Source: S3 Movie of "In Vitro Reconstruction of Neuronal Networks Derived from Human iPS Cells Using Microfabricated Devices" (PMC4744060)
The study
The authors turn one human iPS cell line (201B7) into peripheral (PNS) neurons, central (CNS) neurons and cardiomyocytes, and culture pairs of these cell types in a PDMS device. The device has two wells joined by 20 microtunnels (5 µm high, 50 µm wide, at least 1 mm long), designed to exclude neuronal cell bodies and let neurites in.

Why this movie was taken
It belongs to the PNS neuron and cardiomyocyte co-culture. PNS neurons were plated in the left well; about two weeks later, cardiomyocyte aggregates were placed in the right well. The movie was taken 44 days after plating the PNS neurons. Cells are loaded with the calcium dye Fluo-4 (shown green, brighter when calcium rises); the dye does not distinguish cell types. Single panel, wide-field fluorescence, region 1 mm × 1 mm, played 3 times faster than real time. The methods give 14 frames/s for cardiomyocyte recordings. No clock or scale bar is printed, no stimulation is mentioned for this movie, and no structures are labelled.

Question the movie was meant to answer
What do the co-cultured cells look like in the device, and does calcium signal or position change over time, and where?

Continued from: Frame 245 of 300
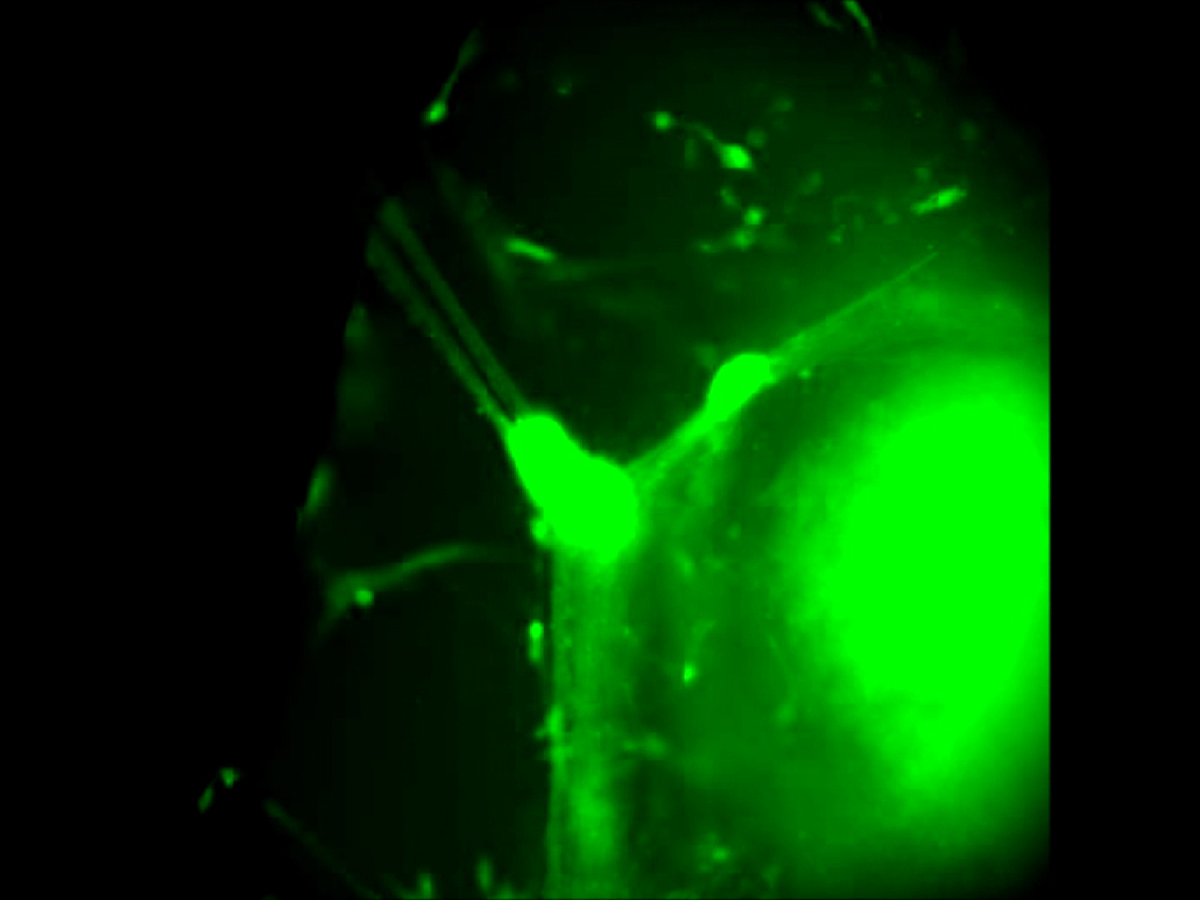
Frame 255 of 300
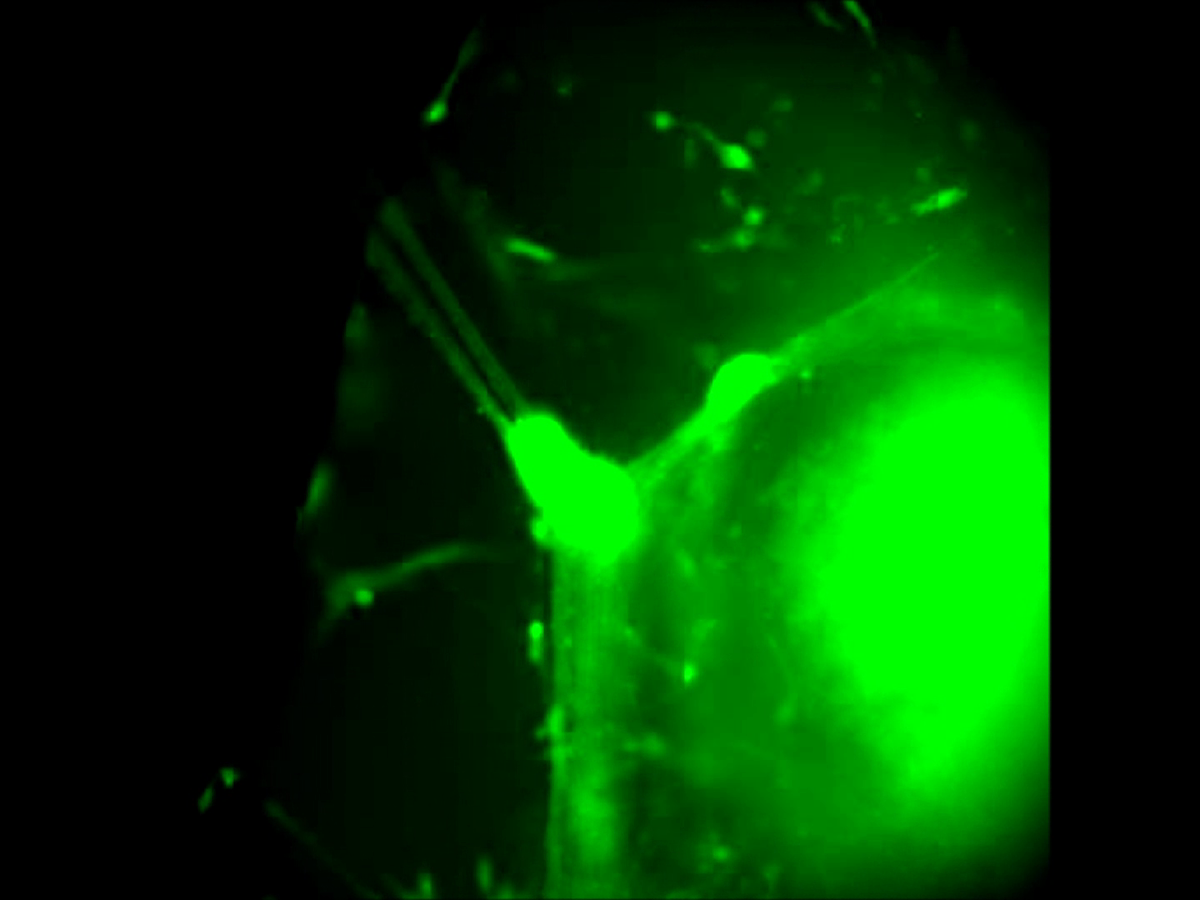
The cardiac tissue ends its second pause by firing again. Fluo-4 stays at its diastolic level through frame 254, then at frame 255 has risen together around the aggregate and through the adjoining sheet. The cord is still almost straight and the small cluster has not moved, so calcium is again climbing before cross-bridges develop visible force.

This onset comes about 34 frames after the last, or 3.4 s if one frame is 0.1 s, the same length as the first pause. That is close to two cycles of 18 frames but about 2 frames, or 0.2 s, short. A pacemaker that fired on time while one impulse failed to spread (exit block) could explain it, but with fixed conduction the pause should be an exact multiple of the cycle (PMC12905712). The first impulse after a rest may travel faster, or a single slow diastolic depolarisation may have lasted this long both times.

Distant cells stay steady, and no visible neuronal transient precedes the rise.

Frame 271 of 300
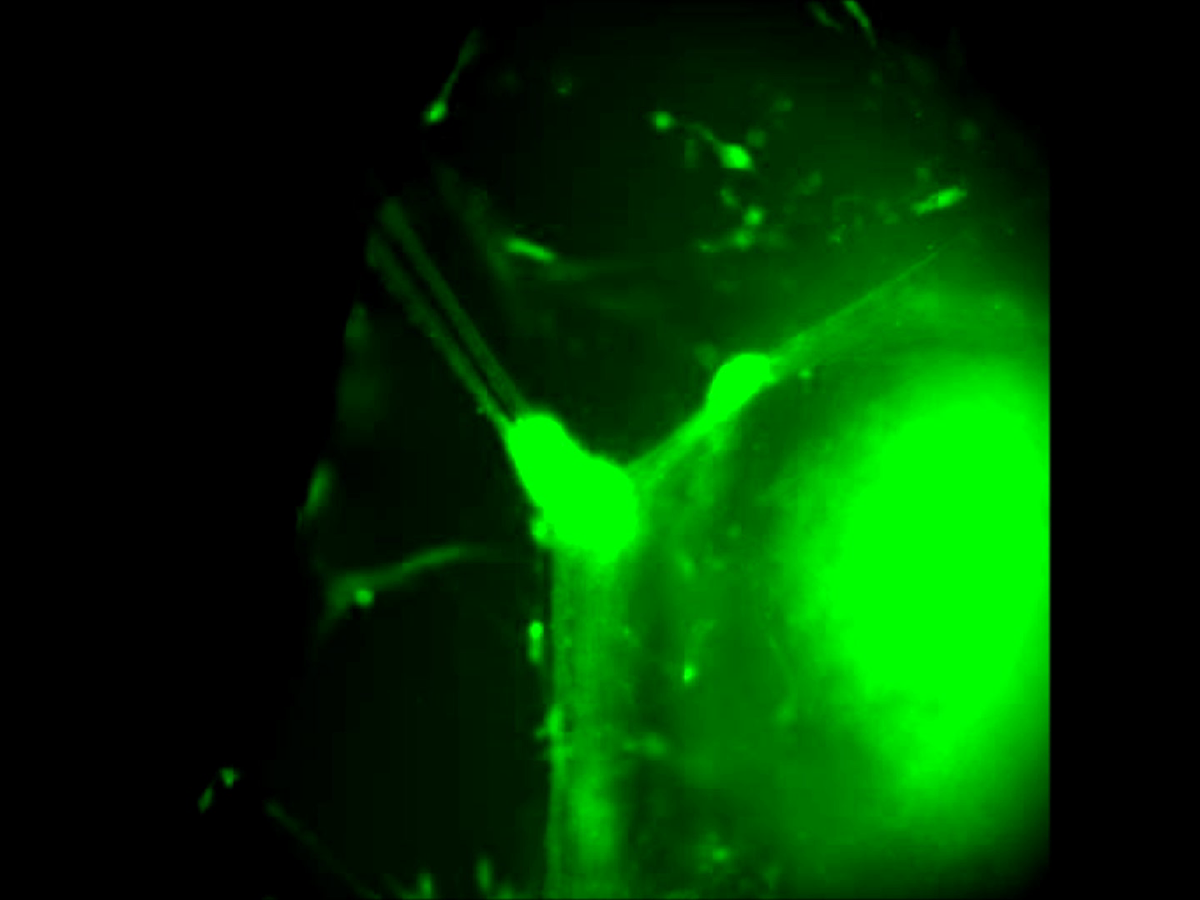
The cardiac tissue carries the calcium rise seen at frame 255 through a complete beat and returns to diastole. Fluo-4 peaks around the aggregate and in the adjoining sheet at frames 257–258, then fades gradually to frame 271. The small cluster and the cord's far end are pulled toward the aggregate from frame 257, furthest at 259–261, and are back in place by about frame 267. Nearly nine-tenths of the calcium rise has gone by then, so tension again ends close to the end of clearance by SERCA and the sodium–calcium exchanger.

The longer rest gave stores and calcium channels extra time to recover, and Fluo-4 in the unsaturated sheet rises slightly more than in the beat before, about 21% against 19%. Much of that difference reflects a lower starting level, and shortening is no greater than before. Saturation prevents the same comparison inside the aggregate.

Frame 271 is only about 16-17 frames after onset, so the lack of a new rise says nothing yet about another dropped beat. Distant cells and the large cluster's far cords stay steady, with no separate neuronal transient.

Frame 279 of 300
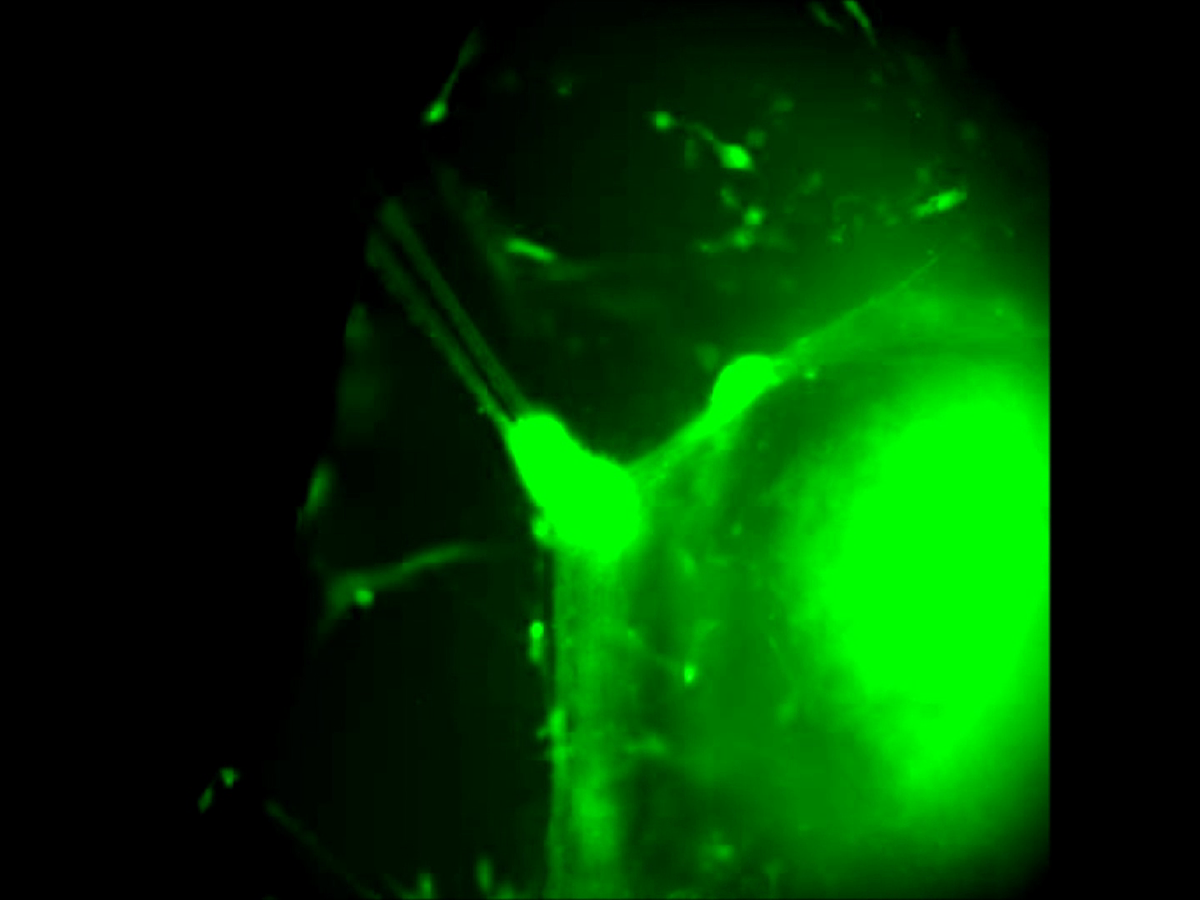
The cardiac tissue fires on schedule after its second pause and is fully shortened by frame 279. Fluo-4 begins to rise at frame 273 around the aggregate and through the adjoining sheet, peaking at frames 275-276. The small cluster starts edging toward the aggregate at frame 275. The pull is near its maximum from 277 to 279, when the aggregate's upper border is drawn inward, the cord's far end has sagged, and the large cluster's near edge has moved slightly the same way. Fluo-4 has already lost nearly half of its rise by frame 279, so cross-bridges are holding force while calcium falls.

Onset falls about 18 frames after the last, so the tissue returned to its usual interval straight after the long one. That fits a single dropped beat better than progressive slowing of the pacemaker, though it does not exclude one slow depolarisation. Scattered cells and the large cluster's far cords stay steady, so no neuronal trigger is visible.

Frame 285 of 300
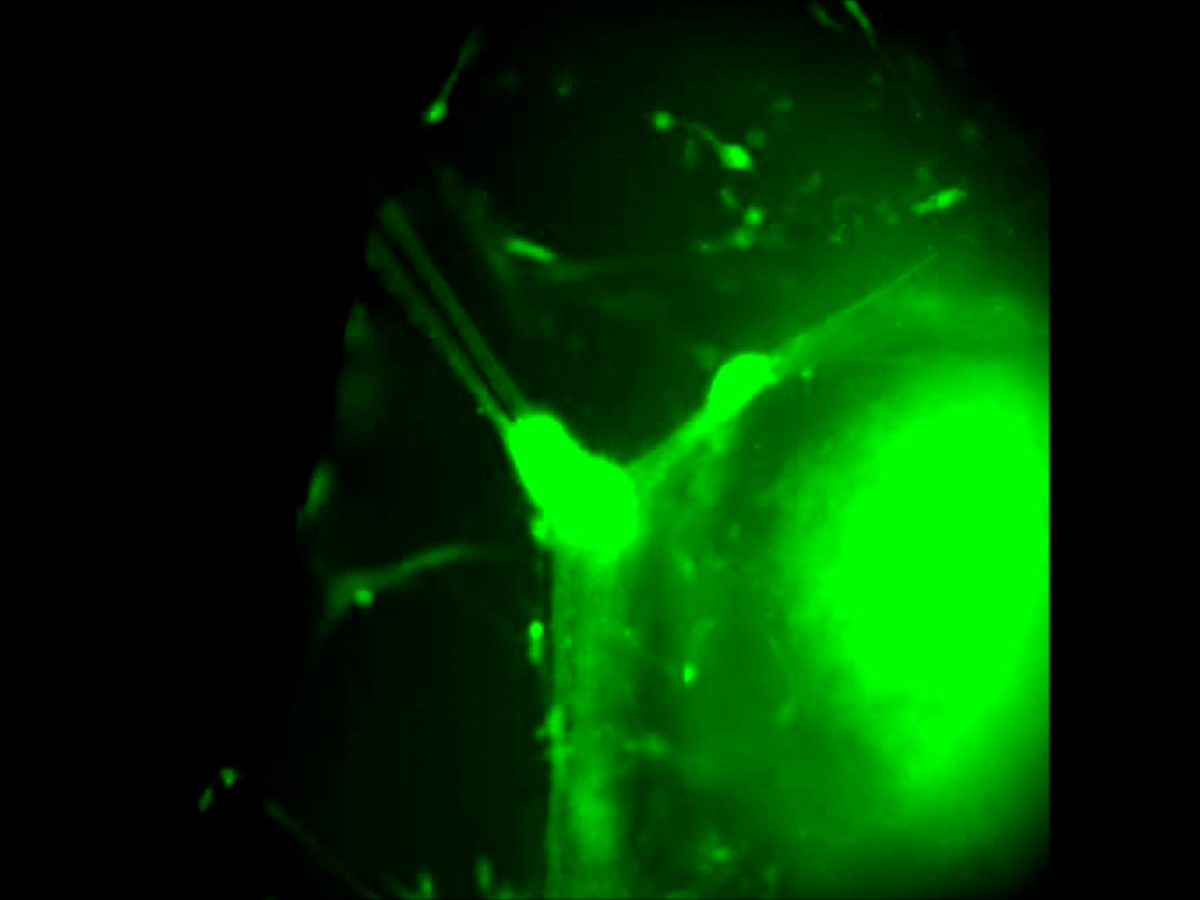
The cardiac tissue passes from peak tension into relaxation. The small cluster and the cord's sagging far end stay pulled toward the aggregate through about frame 282, although Fluo-4 in the adjoining sheet has by then lost about two-thirds of its rise. Over frames 283-285 the cluster slips back, the large cluster's near edge follows and the cord straightens. Most of the tension is thus held for about 6 frames after the calcium peak, or 0.6 s if one frame is 0.1 s, then released quickly, probably because attached cross-bridges help keep thin filaments switched on until calcium falls too far to sustain them.

About a fifth of the Fluo-4 rise remains when the load has come off. This may be unfinished clearance by SERCA and the sodium–calcium exchanger, but Fluo-4 binds calcium tightly and can itself prolong the apparent decay, so the true delay of force behind calcium may be longer than it looks.

Scattered cells and the large cluster's far cords stay steady. Another beat at the usual spacing would start around frames 290–293.

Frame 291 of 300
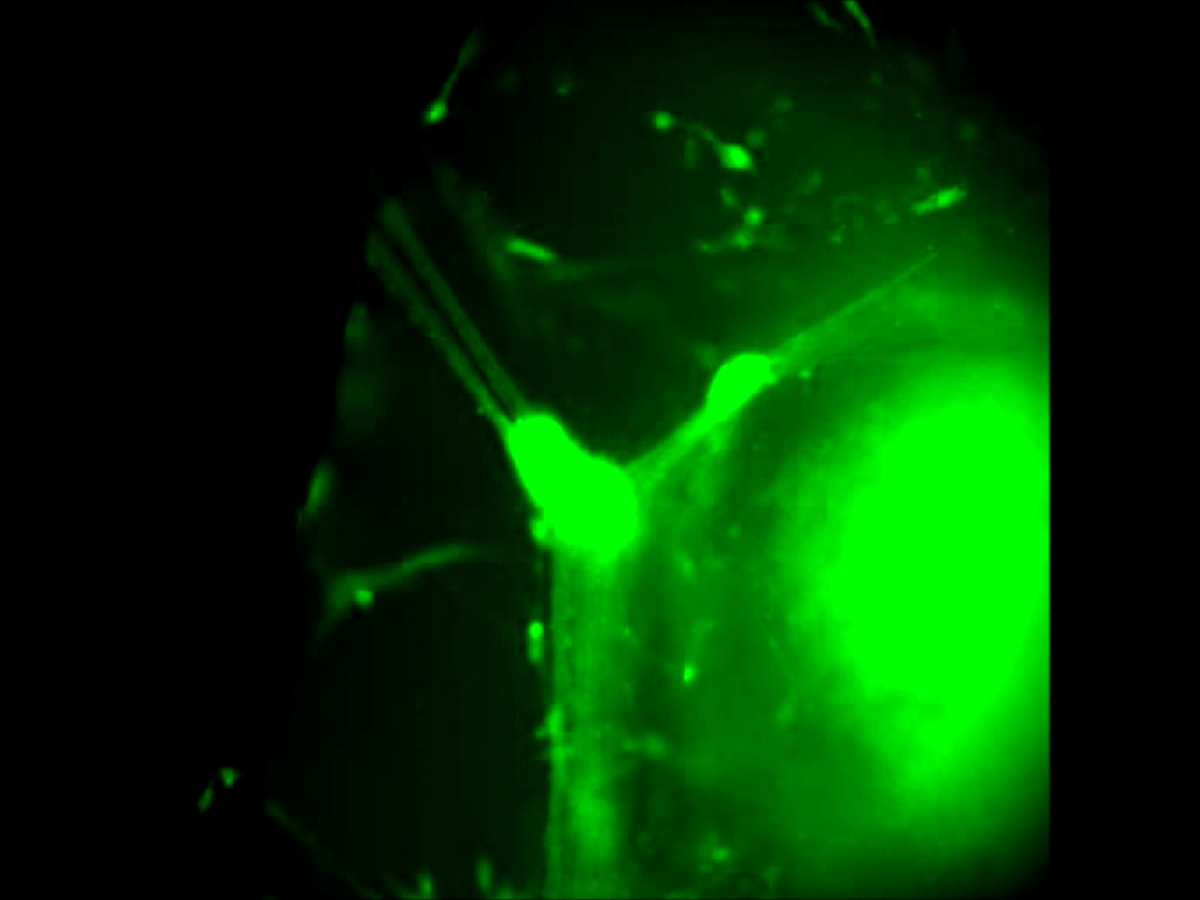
The cardiac tissue finishes recovering and enters diastole. The cord is straight and the small cluster stays essentially still from about frame 286 on, while Fluo-4 around the aggregate and in the adjoining sheet fades slightly further to frame 291. Little force therefore remains to be lost, and the last of the calcium decline probably reflects SERCA and the sodium–calcium exchanger returning the cytosol to its resting level, with some lag from the dye.

No new calcium rise has begun, but with onset at frames 272-274 and cycles of 17-20 frames, the next beat could start anywhere from about frame 289 to 294, so this is not yet a dropped beat. Pacemaker cells may already be depolarising toward threshold. Fluo-4 does not report voltage, and small local calcium releases before a beat would probably be lost in the aggregate's glow. Scattered cells and the large cluster's far cords remain steady.

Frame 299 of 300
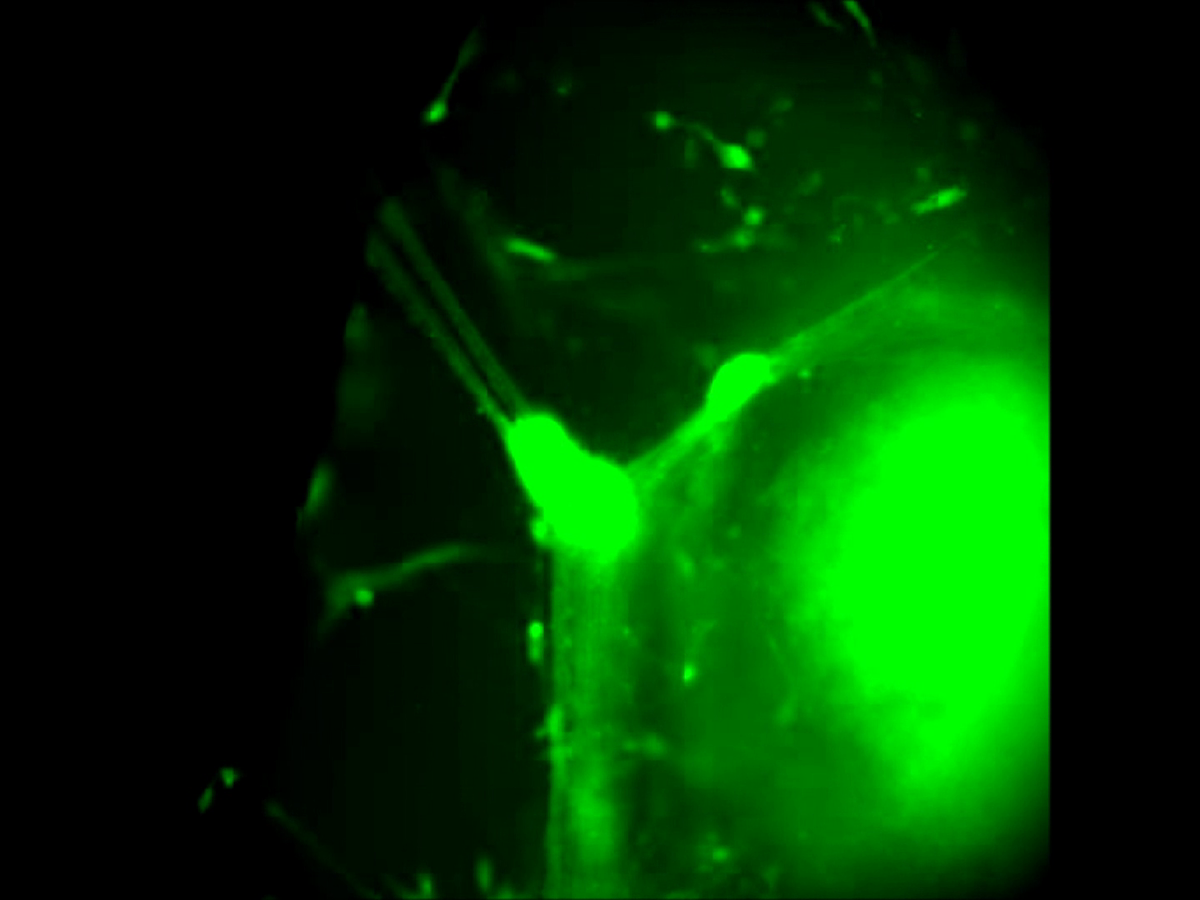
The cardiac tissue is still in diastole when the recording ends. Fluo-4 around the aggregate and in the adjoining sheet keeps drifting very slightly downward from frame 291 to 299, the cord stays straight, and neither the small cluster nor the aggregate's upper border moves. The last onset was at about frame 273, so 26 frames have passed, or about 2.6 s if one frame is 0.1 s, against about 1.8 s for a regular cycle. The next beat is overdue, as it was during the two earlier pauses.

The likely reasons are the same: diastolic depolarisation is slow to reach threshold, or an impulse has not spread from its pacemaker site. Since both earlier pauses lasted about 34 frames, the recording stops too soon to show whether this one would end the same way.

The repeated calcium signals and movement stay centred on the cardiac tissue, while the attached cords and clusters appear to be tugged passively. Scattered cells remain steady, so intrinsic pacing is sufficient to explain this activity; neuronal modulation remains untested.

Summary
Cardiac tissue, probably the large aggregate and adjoining sheet, beats spontaneously. Fluo-4 rises abruptly, by about 19% in the sheet. About one image later the tissue shortens, tugging the small cluster about 4–5 µm and the cord's far end about 6 µm. The pull peaks after calcium does and is released when most of the calcium rise has gone. This order fits sarcoplasmic reticulum release, cross-bridge force, then clearance by SERCA and the sodium–calcium exchanger.

There are 14 beats, with onsets near frames 7, 25, 43, 61, 95, 113, 131, 149, 165, 183, 202, 221, 255 and 273. Most intervals are about 18 frames; two are about 34. Each image is stored twice, so 14 frames/s cannot be applied frame by frame. If the file plays at 30 frames/s and three times real speed, a cycle lasts about 1.8 s (33 beats per minute) and each pause about 3.4 s. The recording ends about 26 frames after the last onset, with another beat overdue. No separate neuronal transient appeared.

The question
Partly answered. The culture looks like a large, thick aggregate bordered by a dimmer sheet, with compact clusters joined by taut cords and scattered spindle-shaped or process-bearing cells (frame 1). Calcium signal and position do change over time: Fluo-4 rises repeatedly around the aggregate and in the sheet (low at frame 253, raised at 255), including a strand and a process-bearing cell between the descending cord and the aggregate. The small cluster, near cord, aggregate border and a spindle-shaped cell at the cord's tip move with each beat (frames 25-35, 273-285); the large cluster moves slightly. Farther cells stay in place, and the large cluster's far cords barely move. Everything fades slowly, probably by bleaching.

Cell identities are inferred, the microtunnels cannot be recognised, and saturation hides calcium changes inside the aggregate and clusters. In the same study's S2 movie, day-16 cardiomyocytes recorded in real time also beat, about every 2.5 s, so pacing need not come from neurons. Neuronal control is untested.

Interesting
1. Both pauses last about 34 frames, roughly two cycles but about 2 frames short, and the usual interval then resumes at once. A pacemaker may keep firing while one impulse fails to spread (exit block), but fixed conduction predicts an exact multiple (PMC12905712), and one slow depolarisation remains possible. Low to moderate confidence, with only two pauses; longer recording with voltage dye or a multielectrode array would show whether hidden pacemaker spikes occur.

2. Autonomic axons might cause the pauses. Stimulating human parasympathetic-like neurons slows co-cultured iPS-derived cardiomyocytes (PMC7289887), and a cholinergic drug slows atrial-like ones (PMC6679373). Low confidence: nothing here shows neuronal firing. Test pause frequency with atropine, with a blocker of neuronal firing sparing cardiac sodium channels, and in cardiomyocytes cultured alone, with a neuron-specific calcium reporter.

3. Each beat pulls the small cluster and cord by nearly the same distance, and they recoil without visible detachment. If these contain neurons, the heart cells load them mechanically, and stretch-sensitive channels could respond. High confidence in the pulling, low in any response. Stain for peripherin and cardiac troponin T, then compare unsaturated neuronal calcium with and without blebbistatin, which stops contraction while largely sparing calcium transients.

